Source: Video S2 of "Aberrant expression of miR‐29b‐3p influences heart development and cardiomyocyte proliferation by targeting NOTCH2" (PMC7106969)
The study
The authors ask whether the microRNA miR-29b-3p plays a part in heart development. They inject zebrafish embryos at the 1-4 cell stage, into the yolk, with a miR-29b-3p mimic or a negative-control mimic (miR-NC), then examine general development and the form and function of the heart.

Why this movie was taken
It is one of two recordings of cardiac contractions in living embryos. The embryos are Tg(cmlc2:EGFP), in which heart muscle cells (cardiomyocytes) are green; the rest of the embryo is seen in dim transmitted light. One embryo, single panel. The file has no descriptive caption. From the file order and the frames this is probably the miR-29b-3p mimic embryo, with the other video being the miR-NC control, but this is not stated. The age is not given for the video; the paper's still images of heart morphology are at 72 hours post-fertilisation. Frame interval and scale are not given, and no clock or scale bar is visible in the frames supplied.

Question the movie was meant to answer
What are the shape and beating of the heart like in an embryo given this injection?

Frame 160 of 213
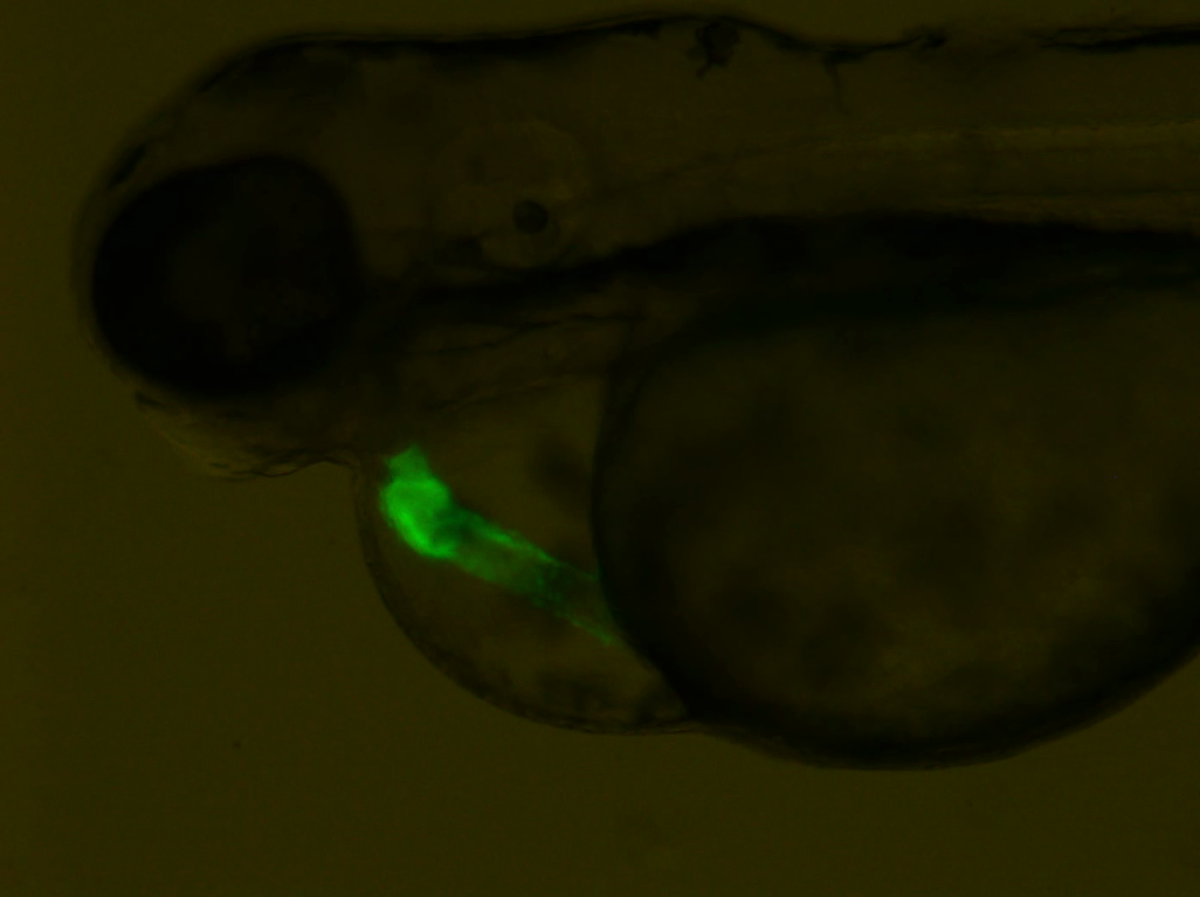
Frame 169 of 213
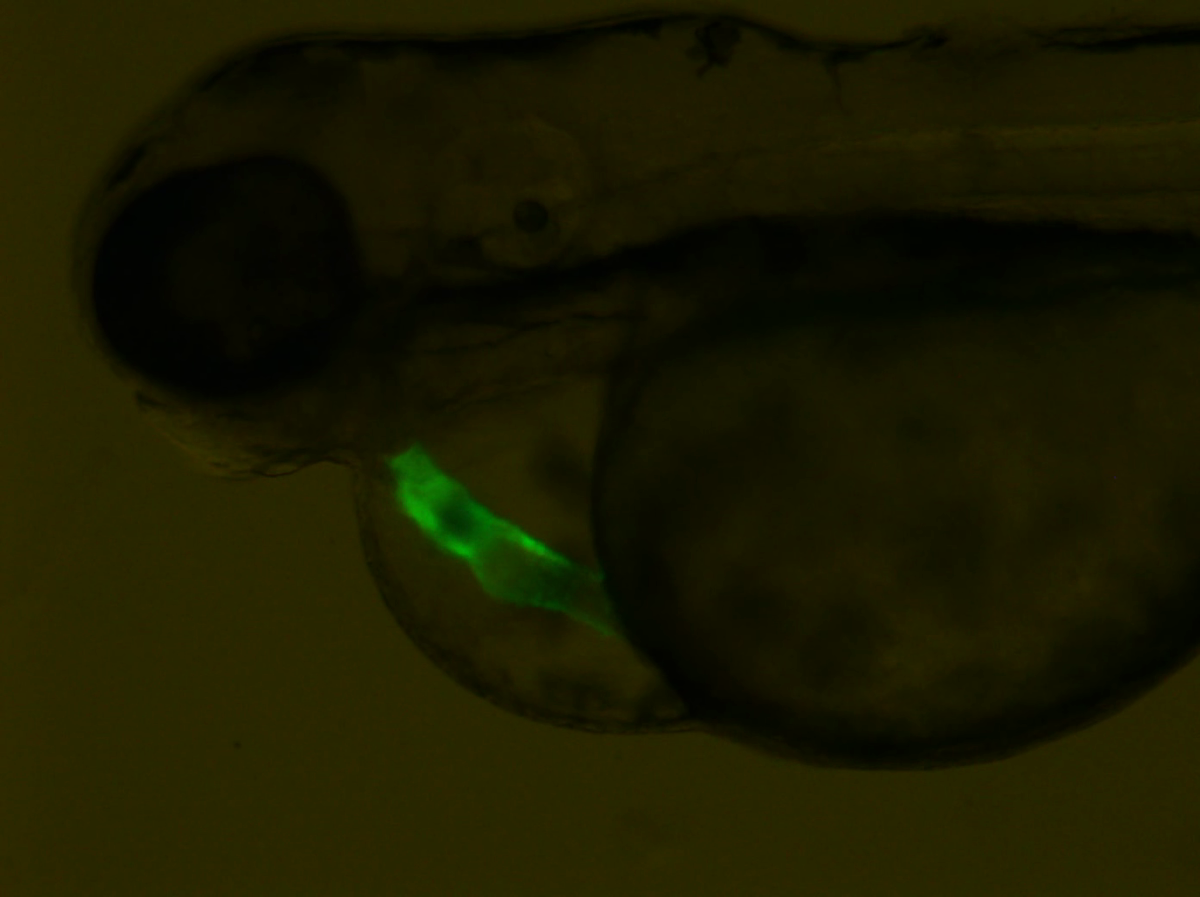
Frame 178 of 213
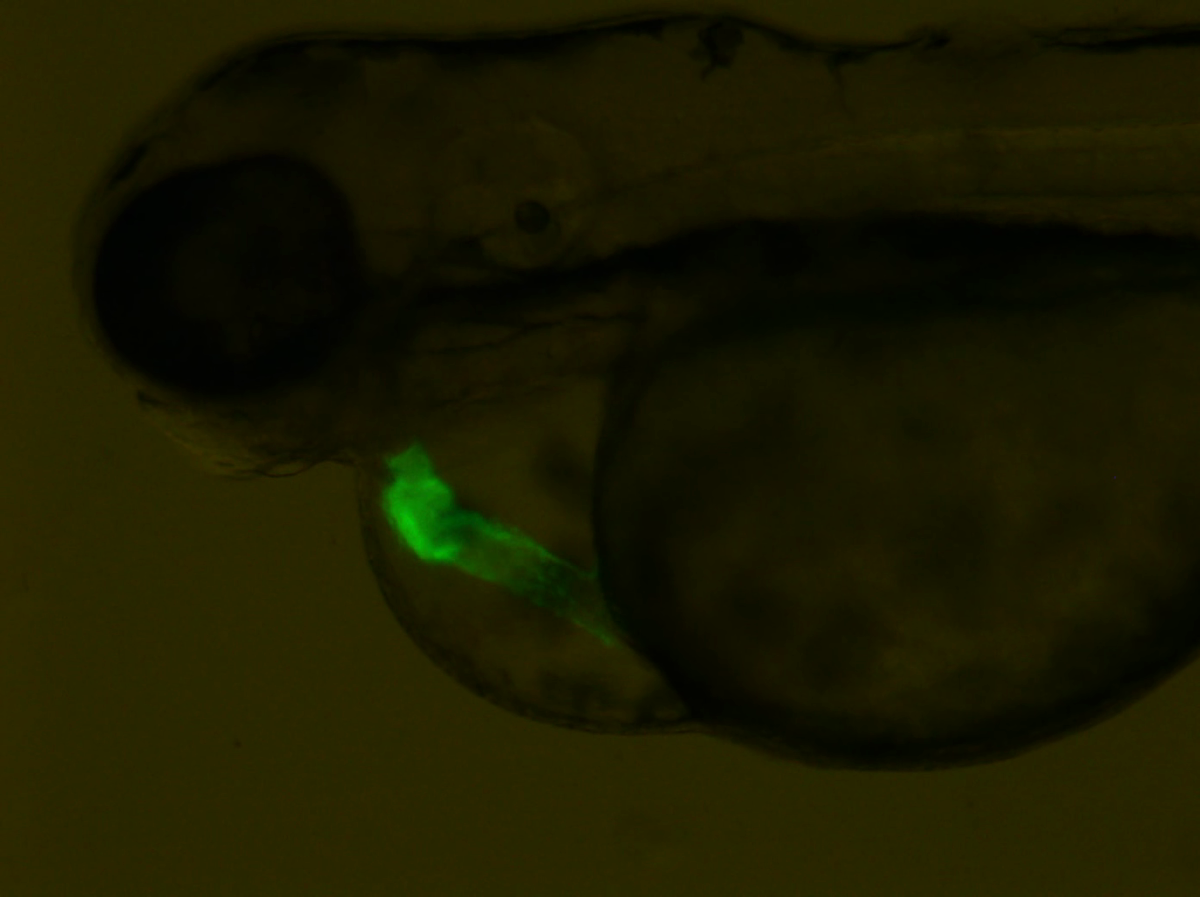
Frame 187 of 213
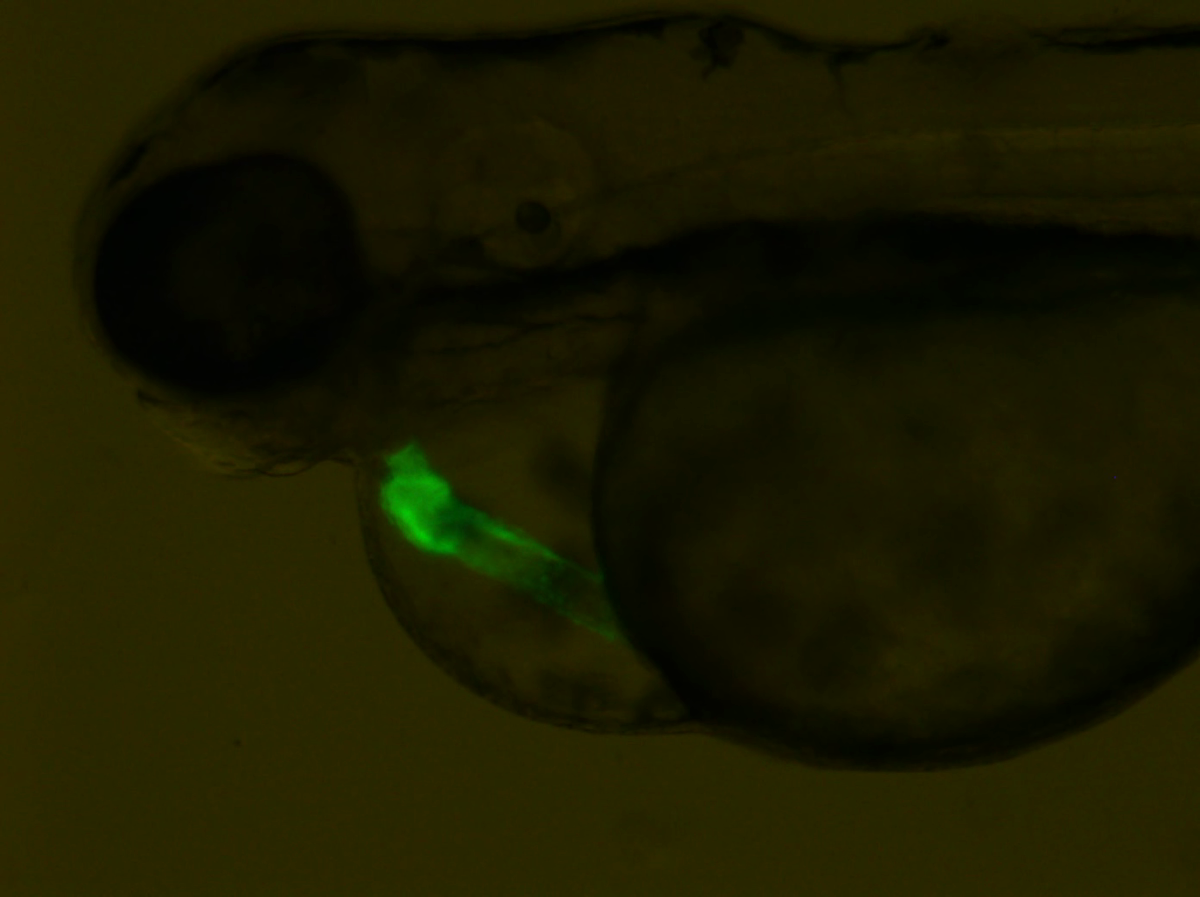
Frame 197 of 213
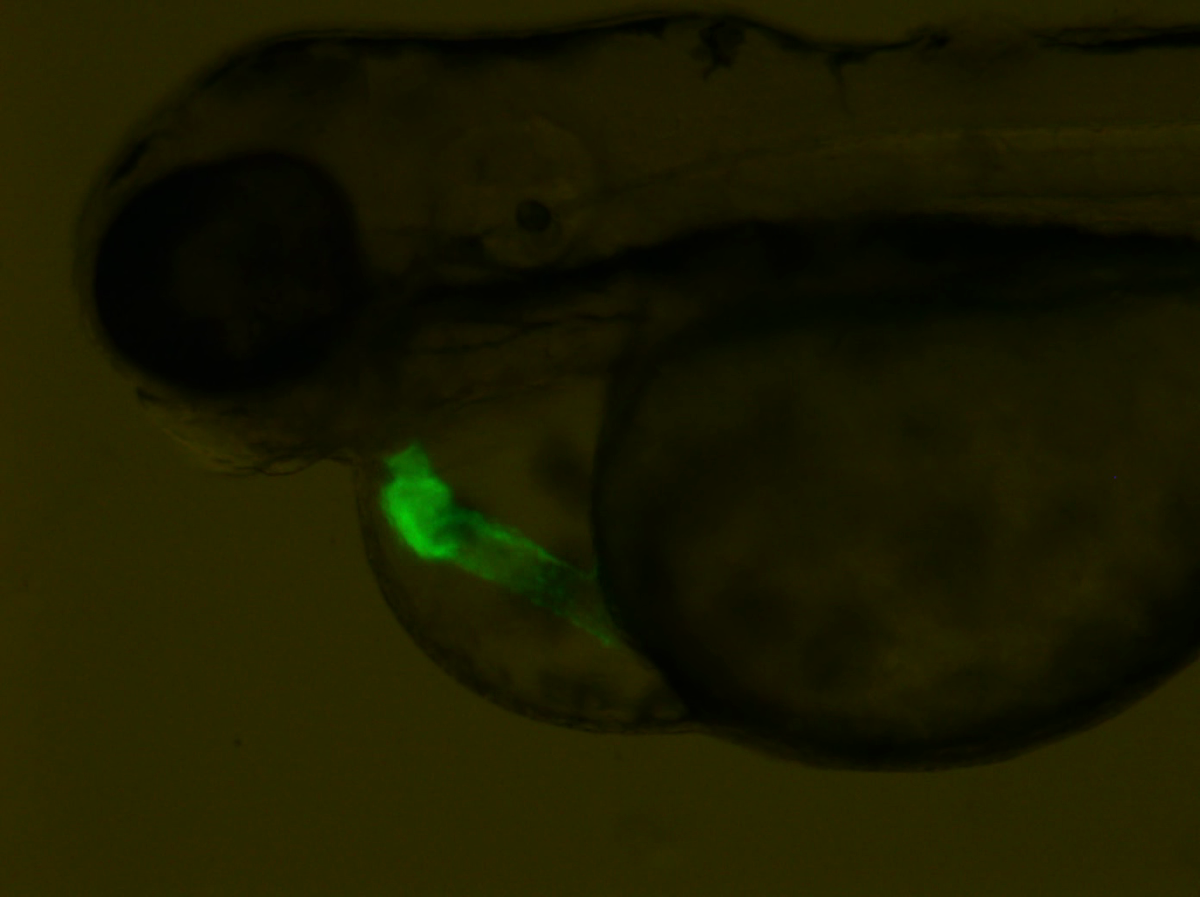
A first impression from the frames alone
Neighbouring beats cannot be one identical cycle sampled at an even rate. Seen: before the ninth filling the ventricle is still compact (183-187), earlier in phase than the slimmer, loosened ventricle at 161-164 or 205-209. Yet the next image (188) is more advanced than 165-169 or 210-213, with a brighter, rounder atrium and a sharper waist. The order then flips again: the less advanced image at 165-169 is followed by a half-emptied ventricle (170), while the more advanced one at 188 is followed by a still-full ventricle (192-196). Beats 3 and 4 differ in the same way: 51-55 is followed by emptying at 56, but 73-76 by a fuller ventricle at 77. The lumen-opening intervals of 27, 17 and 26 frames around frames 95-165 also sit poorly with even sampling, although partial opening at 117 makes that count uncertain. Inference: either the camera images are unevenly spaced or beats really differ in how long they relax and stay filled. The notes' single steady cycle holds only on average, and the compact fraction is less certain than stated.

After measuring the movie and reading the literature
Uneven camera timing makes steady heartbeats look different
Neighbouring heartbeats in this zebrafish movie look out of step most likely because the roughly five pictures per beat were taken at uneven moments, while the heart itself kept a steady beat.

The movie shows a stretched, poorly looped zebrafish heart in a swollen pericardium. The first reader noticed that neighbouring beats do not line up: one beat starts from an earlier posture, shows a later posture in the next picture, then an earlier one again. A heart repeating exactly, photographed at even intervals, could not do that.

The observation holds. The file contains only 49 different pictures, about 5.2 per beat. An even, identical cycle leaves 17% of the variation unexplained; giving each picture its own place on one common cycle leaves 2-3%. Both named pairs of beats show the stated order. Beats 3 and 4 are clear. For beats 8 and 9 the middle difference, 0.012 of a cycle, is within error and rests partly on visible shape.

The reader left open whether camera or heart is to blame. Original timestamps would decide and do not exist here. Three indirect tests favour the camera. First, if beats varied in length, timing error would build up. It does not: error twenty pictures apart equals that one picture apart (ratio 0.94). Simulated beats varying by 3-12% gave 1.83 or more in nearly all runs, while simulated jitter gave 0.65-1.72. Second, the atrial and ventricular sides, measured separately, are early or late together in 37 of 48 pictures (r=0.72-0.75). Third, the error follows neither beat number nor position in the beat.

How the camera came to be uneven is inferred. Steps between pictures fall into two sizes, near 0.14 and 0.25 of a cycle, in all four settings tried, as if one or two ticks of a faster clock were skipped. But a regular tick pattern did not predict one half from the other reliably, two of forty null movies matched it, and the apparent picture-by-picture alternation has a spectral peak that is not significant (p=0.126). The control movie has timing misfit too, but a slower kind.

A two-beat rhythm and a pause fit poorly. The embryo shifts 2-3 pixels late on, which cannot explain beats 3 and 4. Real variation below 3%, or small shifts within a fixed rhythm, remain possible.

The passages, Figure 2 and all seven supplementary images show average rate and shortening but no rhythm. Rebuilding a cycle from few pictures is established, and one study found about five per cycle to be its limit. This is an imaging artefact in one file. Durations, including the compact ventricle's, should not be read from single beats here; the average rhythm can.

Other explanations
Real beat-length variation as the main cause: about 5%. It would explain unequal beats, but phase error should build up (ratio at least 1.83 expected, 0.94 seen). Small real variation under 3% beneath the jitter is not excluded. Variable contraction or filling within a fixed rhythm: about 3%. It would not build up, so test 1 does not exclude it; both chambers shifting together and no beat linkage speak against it. Two-beat alternation: under 2%; fits worse than one beat (0.256-0.269 versus 0.207). Pause or missed beat: under 1%; best single jump 0.05 cycle, 0.207 to 0.191. Movement or focus: contributes after frame 170, not in beats 3/4. Compression: accounts for 101 and 151 only. Hold times in the file carrying the true times: barely helps the main movie (0.174 to 0.170). A perfectly even identical cycle: unlikely, agreeing with the reader.

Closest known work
Nearest opened: PMC6340645 (passages) estimates cardiac phase of each frame and rebuilds one cycle from low-frame-rate mouse ultrasound; about 5 frames per cycle is where its phase estimation begins to break down, and ours has 5.16. Same principle; differs in animal, and the passages read do not diagnose uneven acquisition. PMC2664803 (passages) measures zebrafish heartbeat regularity from blood-flow video with a cardiotoxic drug. PMC9405297 (passages) records zebrafish hearts at 30 fps. PMC5944013 (opened, searched words absent). PMC8284633 (search abstract only) retrospective gating in zebrafish. What is left as new is only the timing diagnosis of this one file.

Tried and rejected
Two-beat cycle, single phase jump, slow rate change: no large gain. File hold times: no gain. Strict alternation over the whole movie: no gain (0.174 versus 0.174); it helps in a window chosen afterwards, images 9-24 (0.210 to 0.068), and modestly elsewhere. Regular tick model: modest, not reliably predictive; a planted tick was recovered (0.155 to 0.035). Spectral peak as proof of alternation: dropped, p=0.126. Beat-length variation: planted and detectable, not seen.

